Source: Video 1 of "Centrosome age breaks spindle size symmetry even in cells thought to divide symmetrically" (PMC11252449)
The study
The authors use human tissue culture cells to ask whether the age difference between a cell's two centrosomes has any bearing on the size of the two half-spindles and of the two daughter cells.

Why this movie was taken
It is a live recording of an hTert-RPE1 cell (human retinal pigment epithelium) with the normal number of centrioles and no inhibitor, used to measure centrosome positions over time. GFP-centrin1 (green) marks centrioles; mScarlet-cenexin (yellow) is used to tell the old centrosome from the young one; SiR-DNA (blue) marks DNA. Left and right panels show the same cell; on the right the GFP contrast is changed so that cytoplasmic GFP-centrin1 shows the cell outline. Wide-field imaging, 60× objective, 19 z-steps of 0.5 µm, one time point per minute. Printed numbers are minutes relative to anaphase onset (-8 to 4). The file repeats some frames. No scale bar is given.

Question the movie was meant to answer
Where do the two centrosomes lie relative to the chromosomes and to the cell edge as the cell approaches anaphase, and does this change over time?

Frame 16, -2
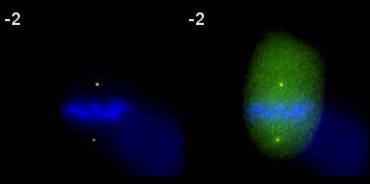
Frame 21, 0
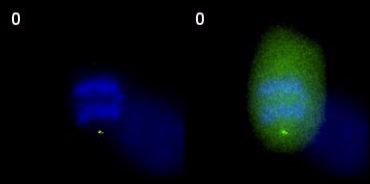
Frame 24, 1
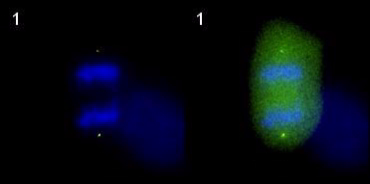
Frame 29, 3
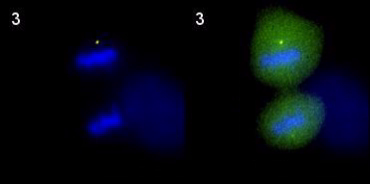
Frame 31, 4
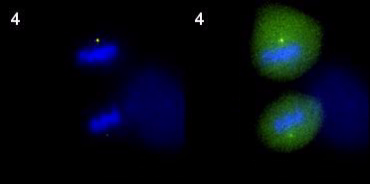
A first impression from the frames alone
Nearly equal half-spindles still give clearly unequal daughters. From -3 to -1 the plate lies close to midway between the poles, yet the furrow cuts below mid-cell and the upper daughter has about 1.5 times the outline area. In this cell, whole-spindle position in the cell predicts daughter size better than half-spindle asymmetry does. This matters for the study because an effect of centrosome age on daughter size could act through spindle placement, half-spindle length, or both. It is known that the anaphase spindle positions the furrow; the relative weight of the two inputs here is inference from one cell.

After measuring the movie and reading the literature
Off-centre spindle precedes unequal division in one cell
In the one human cell filmed, the two halves of the spindle were about equal just before division, but the whole spindle sat near one end of the cell, and the daughter at that end came out clearly smaller in outline, as earlier work on off-centre spindles would predict.

This is one cell dividing once. Causation, 3D volume and generality could not be tested: the file has no z-stack, and the paper has no second movie.

The first reader's observation holds. The 33 frames contain 13 time points. At -3, -2 and -1 min the upper and lower half-spindles measure 27.4/27.4, 27.3/28.5 and 29.6/30.0 px. At the five earlier points the lower half was longer, on the side of the future smaller daughter. At +4 min the upper daughter has 1.41 to 1.57 times the lower one's outline area across thresholds, or 1.42 to 1.44 when each is thresholded to its own brightness.

What is unequal before anaphase is the placement of the whole spindle: at -1 min the upper pole is 42-48 px from the cell end, the lower pole 11-17 px. I separated the two inputs. A cut at the pole midpoint predicts an asymmetry of +30 to +32%; the half-spindle difference alone predicts -0.4 to -0.7%. Over the eight metaphase points the placement term always has the right sign and the half-spindle term is zero or opposite.

Several measurements do not fit a simple placement rule. Placement predicts more than the 17-22% found at +4. Part of this may be recentring, since the chromosome midpoint lies at 0.57-0.58 of cell length after anaphase onset against 0.62 for the plate. The furrow at +2 gives only 8-14%, below the 16-17% of the chromosome midpoint, and the imbalance rises to 19-24% at +3. Flow, neighbour contact or tilt in depth may add to it.

So the interpretation is partly supported. In this cell placement has the right direction and half-spindle length does not. Because the half-spindle input was near zero, one cell cannot rank the two.

The principle is known. The source paper names both inputs and tests placement against centrosome age, finding no mean bias in 28 live cells; its discussion repeats that whole-spindle placement is unbiased. Its plotted distances vary widely, so one off-centre cell does not contradict it. Tan et al. 2015, the nearest paper opened, separates the same inputs in HeLa and credits Kiyomitsu and Cheeseman 2013 for the effect of whole-spindle position. Anaphase recentring is in the Kif18b paper.

What remains is a detail about the chosen example. Fig. S1D shows the same cell, and its cenexin panels suggest that the upper pole is old. If so, the larger daughter probably inherits the old centrosome without a longer old half-spindle. I found no per-cell plot of daughter size against either input in the figures and passages opened.

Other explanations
1. Projection, focus or tilt exaggerates the size difference (20% for most of it, more for part). For: wide-field; upper pole missing at 0, lower at +2/+3. Against: 1.41-1.57 across thresholds, green sum agrees in direction, edge widths show no consistent blur of one daughter. Needs the z-stack.
2. Late flow, contraction or contact with the lower-right neighbour adds asymmetry during ingression (about 40% as a contributor). For: AI 8-14% at +2, 19-24% at +3; lower part 3350 to 2816 px, upper 4019 to 4253. Against: neck position at +2 is broad (3-7 rows), and the plate-midpoint cut was already 15-17%.
3. Half-spindle length asymmetry drives it (below 5%). Its predicted term is zero or opposite in sign at 8 of 8 metaphase time points.
4. A centrosome-age effect by another route (about 10%). The upper spot brightens when cenexin is added in the same-cell panel, the lower does not; red:green is higher in the upper spot at 7 of 8 metaphase time points, tied at -1. So the upper pole is probably old and the larger daughter probably inherits it. One cell has an even chance of this; population data show no age bias in placement.
5. Plate centroid pulled by the neighbour nucleus: rejected; left and right strips of the plate agree within about 2.2 px.

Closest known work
Nearest opened: PMC4536468 (Tan et al. 2015, passages). HeLa: asymmetric plate position gives unequal daughters; it cites Kiyomitsu and Cheeseman 2013 for unequal division from asymmetric position of the ENTIRE spindle, reports spindles often off-centre at anaphase onset, and measures spindle offset to separate the two inputs. Same: both inputs and the need to separate them. Different: HeLa, centriole and depletion perturbations; wild-type daughters never differed by more than 20%. Left as new here: only one unperturbed RPE1 example with a larger outline difference (about 1.4-1.6).
PMC6028548 (Kif18b 2018, passages): HeLa spindle mispositioning is corrected in anaphase; matches the partial recentring.
PMC11252449 (source, passages): same cell type, population means.
PMC4177044 (Kiyomitsu and Cheeseman 2013): tried, not in the open collection; known here only through checks.
PMC8885824 (abstract in search only): size difference grows during cytokinesis in a C. elegans neuroblast; a loose parallel to the rise from +2 to +3.

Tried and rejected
Checked: repeated frames, left-right panel offset (-1 px), plate thresholds 80-170, three strips across the plate, outline thresholds 10-60, relative thresholds, edge widths, oblique furrow lines, placement/half-spindle decomposition, furrow row against plate midpoint.
Not usable: micron scale. The Fig. S1D bar gives a spindle of about 7 µm and a lower pole-cortex distance of about 2 µm, below every live point seen in Fig. 2F; I use ratios only. Rotational volume estimates (1.6-1.8) assume round sections. Comparing this cell's AI with the 2±5.3% of Fig. 2D is unsafe, since those were fixed cells measured in 3D sections.
Went against the reading: placement over-predicts daughter AI; furrow AI at +2 is low; placement was much weaker at -8 (+15 to +18%) than from -7 on (+29 to +37%), so it is not a fixed property of the cell.

